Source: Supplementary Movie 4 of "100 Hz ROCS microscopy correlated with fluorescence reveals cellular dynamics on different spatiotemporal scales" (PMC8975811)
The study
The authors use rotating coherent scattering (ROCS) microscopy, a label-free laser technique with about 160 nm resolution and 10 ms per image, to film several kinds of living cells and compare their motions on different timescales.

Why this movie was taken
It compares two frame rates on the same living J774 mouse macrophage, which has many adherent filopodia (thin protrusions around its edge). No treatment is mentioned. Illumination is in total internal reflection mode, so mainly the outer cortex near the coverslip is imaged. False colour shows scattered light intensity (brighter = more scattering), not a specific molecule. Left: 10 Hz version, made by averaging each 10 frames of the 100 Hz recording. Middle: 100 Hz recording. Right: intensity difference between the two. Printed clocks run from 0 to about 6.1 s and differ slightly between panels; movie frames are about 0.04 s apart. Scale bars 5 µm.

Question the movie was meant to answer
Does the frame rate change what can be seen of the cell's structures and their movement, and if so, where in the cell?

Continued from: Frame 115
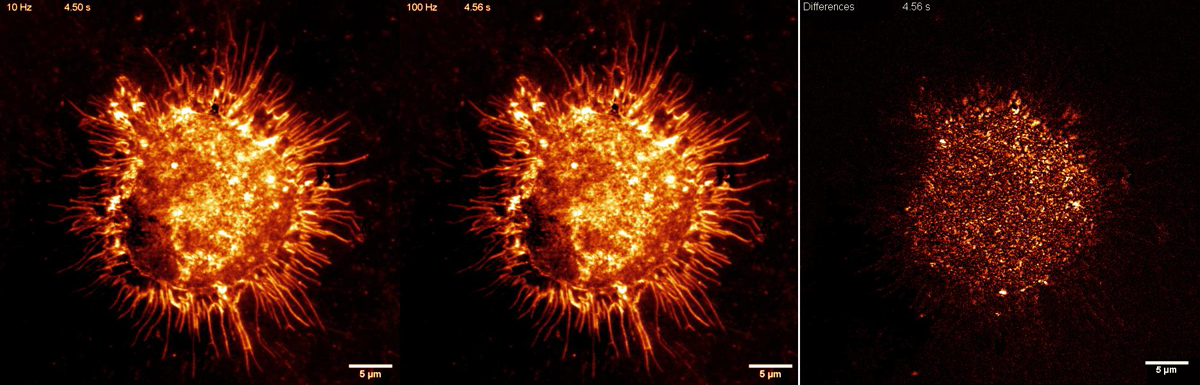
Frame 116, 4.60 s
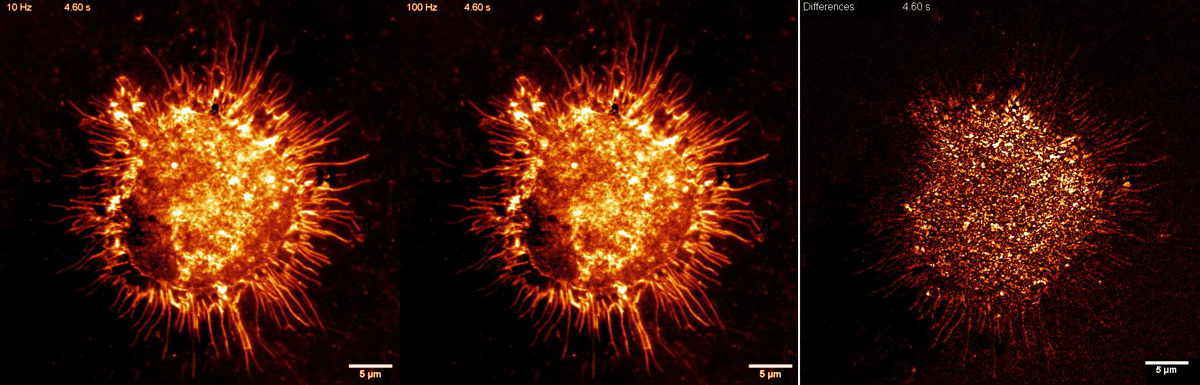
The cortex moves away from its average arrangement again, returning strong difference signal across the whole body by 4.60 s, coarsest from the top toward the right flank. The confined sites do the opposite: the main lower-edge spot and the compact right-flank cluster shrink in place, and the site near the tufted protrusion's base no longer stands out. Their independence from the slow cycle again fits fast local jostling. The lower-right margin chain persists as a short arc, so it was more than a one-frame flare.

Filopodial traces reappear together, but selectively: clear on filopodia pointing down, right and upper right, weaker on those pointing lower right. The whole field is displaced by about 10 nm along that lower-right diagonal, and a filopodium sliding along its own axis changes little. Specks on the bare glass move with the filopodia, so this is movement of the stage or optics, not of the cell. It adds little to the body's signal: in frames where the field has hardly moved, the body is still about a quarter stronger at window starts than at mid-window. The patchy body signal therefore reports local cortical displacement. Filopodial lengths and attachments are unchanged.

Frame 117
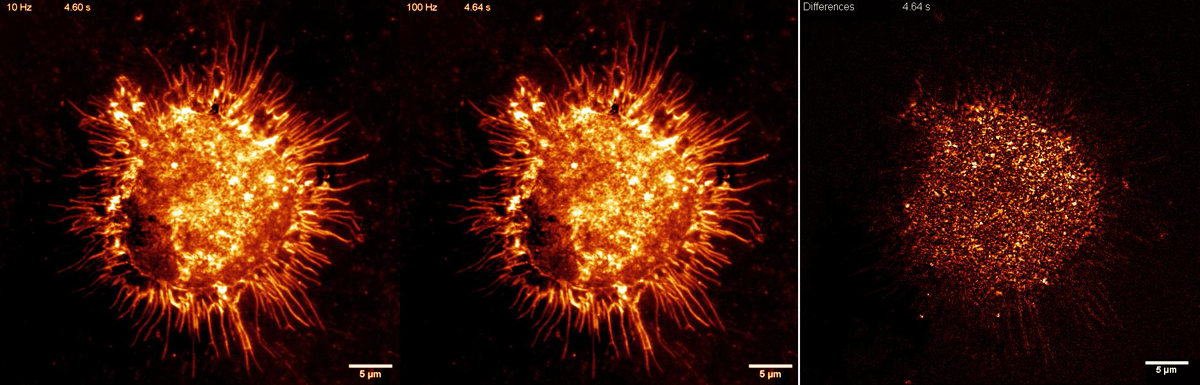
The cortex moves back toward its average arrangement, and what remains separates its own restlessness from movement of the whole field. By 4.64 s most filopodial traces have nearly vanished, while the body stays densely grainy. The shared shift, which glass specks also follow, explains the filopodial signal that came and went, but not this remaining grain. That grain more likely reflects cortex, membrane and vesicles jostling within tens of milliseconds, plus a little detection noise.

The coarse clusters from the top to the right flank thin into scattered small spots, again fitting patches displaced together and slowly. The arc on the lower-right margin shrinks to one compact, bright spot, perhaps a vesicle or filopodial base fluctuating faster than the membrane around it.

A few downward-pointing filopodia keep faint traces while those at the upper right lose theirs. The field's remaining displacement is now about 5 nm and mainly sideways, which disturbs downward-pointing filopodia most, so independent bending need not be invoked. Filopodial lengths, attachments and the dark patch are unchanged.

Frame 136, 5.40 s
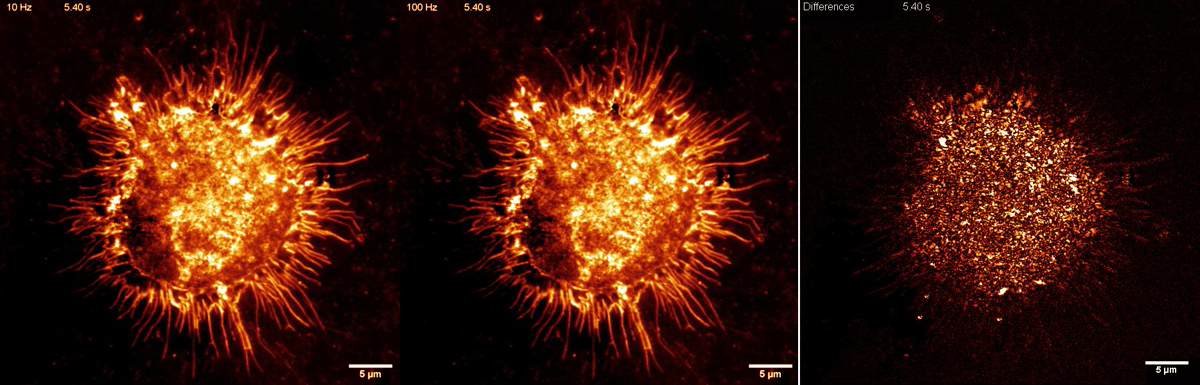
The macrophage's cortex keeps its restlessness, with local sites flaring independently while the adherent filopodia hold their lengths and attachments. The body's difference signal rises and falls with each averaging window: it peaks at the starts sampled (4.80, 5.00, 5.20 and 5.40 s) and is quietest late in the windows (4.88, 5.08, 5.28 s). The peak at 5.40 s is thus one more turn of the same cycle, not a surge, and again fits displacement accumulating over tens of milliseconds, coarsest toward the top and right flank.

One compact site on the upper-right margin is bright at 4.88, 5.00 and 5.04 s, even when the body is quiet, and is gone by 5.08 s. A filopodial base or membrane fold fluctuating there could explain this. The site near the tufted protrusion's base recurs in place and is strong at 5.32 and 5.40 s, as are small spots on the lower margin, which supports confined vesicles or tethered membrane.

At 5.40 s, left- and right-pointing filopodia regain traces more clearly than downward ones, unlike at 4.60 s. The field's shift is now about 5 nm and vertical, which would do this, though the signal among the top filopodial bases may be local movement.

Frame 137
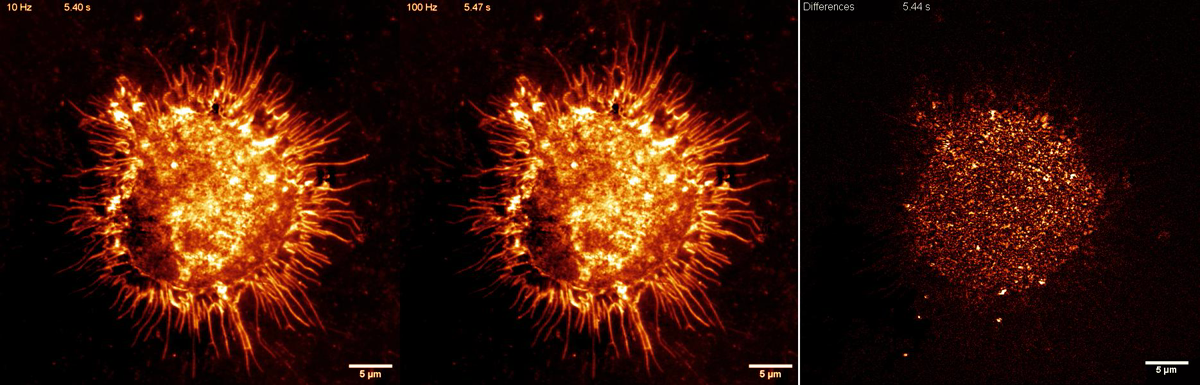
The macrophage's cortex returns toward its average arrangement, and the sites that stood out at 5.40 s now separate into slower and faster movers. The 100 Hz clock skips ahead here, so about 70 ms rather than 40 ms pass between these frames. The difference signal among the top filopodial bases mostly fades along with the side-pointing filopodial traces. That region therefore probably moved slowly, either with the shift of the whole field or by local bending, leaving only two small patches near the top margin. The site near the tufted protrusion's base also collapses to a few thin streaks. Its scattering has begun to fall from a high level, so its flare at 5.40 s was mainly a gradual change, such as a membrane patch or vesicle cluster lifting from the glass, unlike its abrupt jump at 3.28 s.

By contrast, two spots on the lower margin keep their positions and brightness, and the upper part of the right-flank cluster persists, as confined vesicles or filopodial bases jostling within tens of milliseconds would. The fine grain across the body again suggests fast cortical jostling, plus a little noise. Filopodial lengths and the dark patch are unchanged.

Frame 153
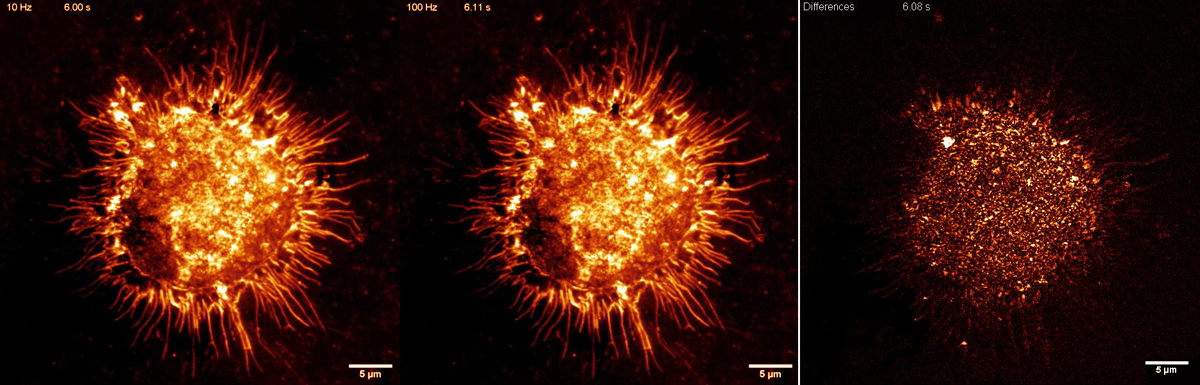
A small site in the cortex at the base of the tufted protrusion becomes the most restless place in the macrophage, while its adherent filopodia keep their lengths and attachments. Its scattering sinks by about a third until 5.76 s, then climbs back, with the last and steepest rise just before 6.08 s, when its difference signal flares well above the surrounding body. Because it repeatedly returns to the same place, a confined vesicle cluster or a membrane patch approaching and leaving the glass fits better than transport.

Other sites fluctuate on their own schedules. A right-flank spot recurs in place, with a brief bright cluster above it at 5.76 s. The main lower-edge spot blinks: strong at 5.88, 6.00 and 6.04 s, weak at 5.92, 5.96 and 6.08 s, so it has not settled. At 6.08 s, streaks among the filopodial bases beside the tuft suggest slight bending or a local shift.

Compared with the start, two clumps in the tuft now scatter much more and the clump on the top margin less, so the adherent face has also been remodelled over seconds. The whole body remains grainy, so the faster recording mainly adds cortical dynamics, and little about these anchored filopodia.

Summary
The macrophage combines a stable adhesive fringe with a restless cortex. Filopodia, known elsewhere to contain bundled actin, kept their lengths and attachments for 6.1 s, as did the dark patch its outline, perhaps membrane lifted off the glass. Beneath the body, cortex, membrane and nearby vesicles fluctuated over a continuous range of times, from 40 ms to seconds, without separate fast and slow steps. Progressive displacement explains why the difference was strong at averaging-window starts (2.00, 3.60, 4.60, 5.40 s) and weak near the window centres (2.76, 3.64, 4.56 s). The upper body, from top to right flank, fluctuated most, even at equal brightness. Confined sites changed independently: spots along the lower margin blinked, and one at the tufted protrusion's base brightened abruptly at 3.28 s and again before 6.08 s. Filopodial traces came and went together with nanometre shifts and small brightness changes of the whole field, so they do not show bending. Slower remodelling also occurred: a right-flank patch brightened from about 2.7 to 3.8 s and then subsided, clumps in the tuft brightened, and one on the top margin thinned. The outline did not change.

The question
Yes for movement, hardly for structure. Body, filopodia and dark patch look alike at both rates throughout. What changes is the movement that can be seen, and this lies in the cell body. Near window centres (2.76, 3.64, 4.64 s), filopodial traces almost vanish while the body stays grainy, so 100 Hz adds cortical dynamics that averaging blurs. Brightness and detection noise do not explain this: at equal brightness the body differs three to four times as strongly as the filopodia, which serve as a control within the same images. In mean square, noise can account for at most about 15% of the body's change over 40 ms. Filopodial traces at 0.00 and 4.60 s mostly report movement and brightness changes of the whole field.

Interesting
1. A site at the tufted protrusion's base changes repeatedly in place, once by about a quarter within 40 ms (3.28 s) and again at 6.08 s. It could be a vesicle touching the surface or a membrane patch changing height, perhaps linked to uptake. I am confident that it recurs and can jump, not of its identity. Correlated fluorescence of endosomes and membrane could test this.

2. The upper cortex shows the largest displacements (2.00, 3.80, 4.40 s), about a quarter above the lower body over 40 ms and 40% over 400 ms at equal brightness. It may be softer or less firmly attached. I am confident of the bias, less so of its cause. Myosin inhibition or height-sensitive imaging could separate the explanations. Removing ezrin, radixin and moesin would be a poor test, because macrophages without them keep normal cortex mechanics and membrane attachment (PMC11535515).

3. Lower-margin spots stay bright at some window centres (2.76 s) and switch on and off. One looked like a short rod changing angle at 1.56-1.84 s, which favours a small waving protrusion over a vesicle there. I am fairly confident of their confinement. Tracking them in the raw 100 Hz data with actin and membrane labels could identify them.

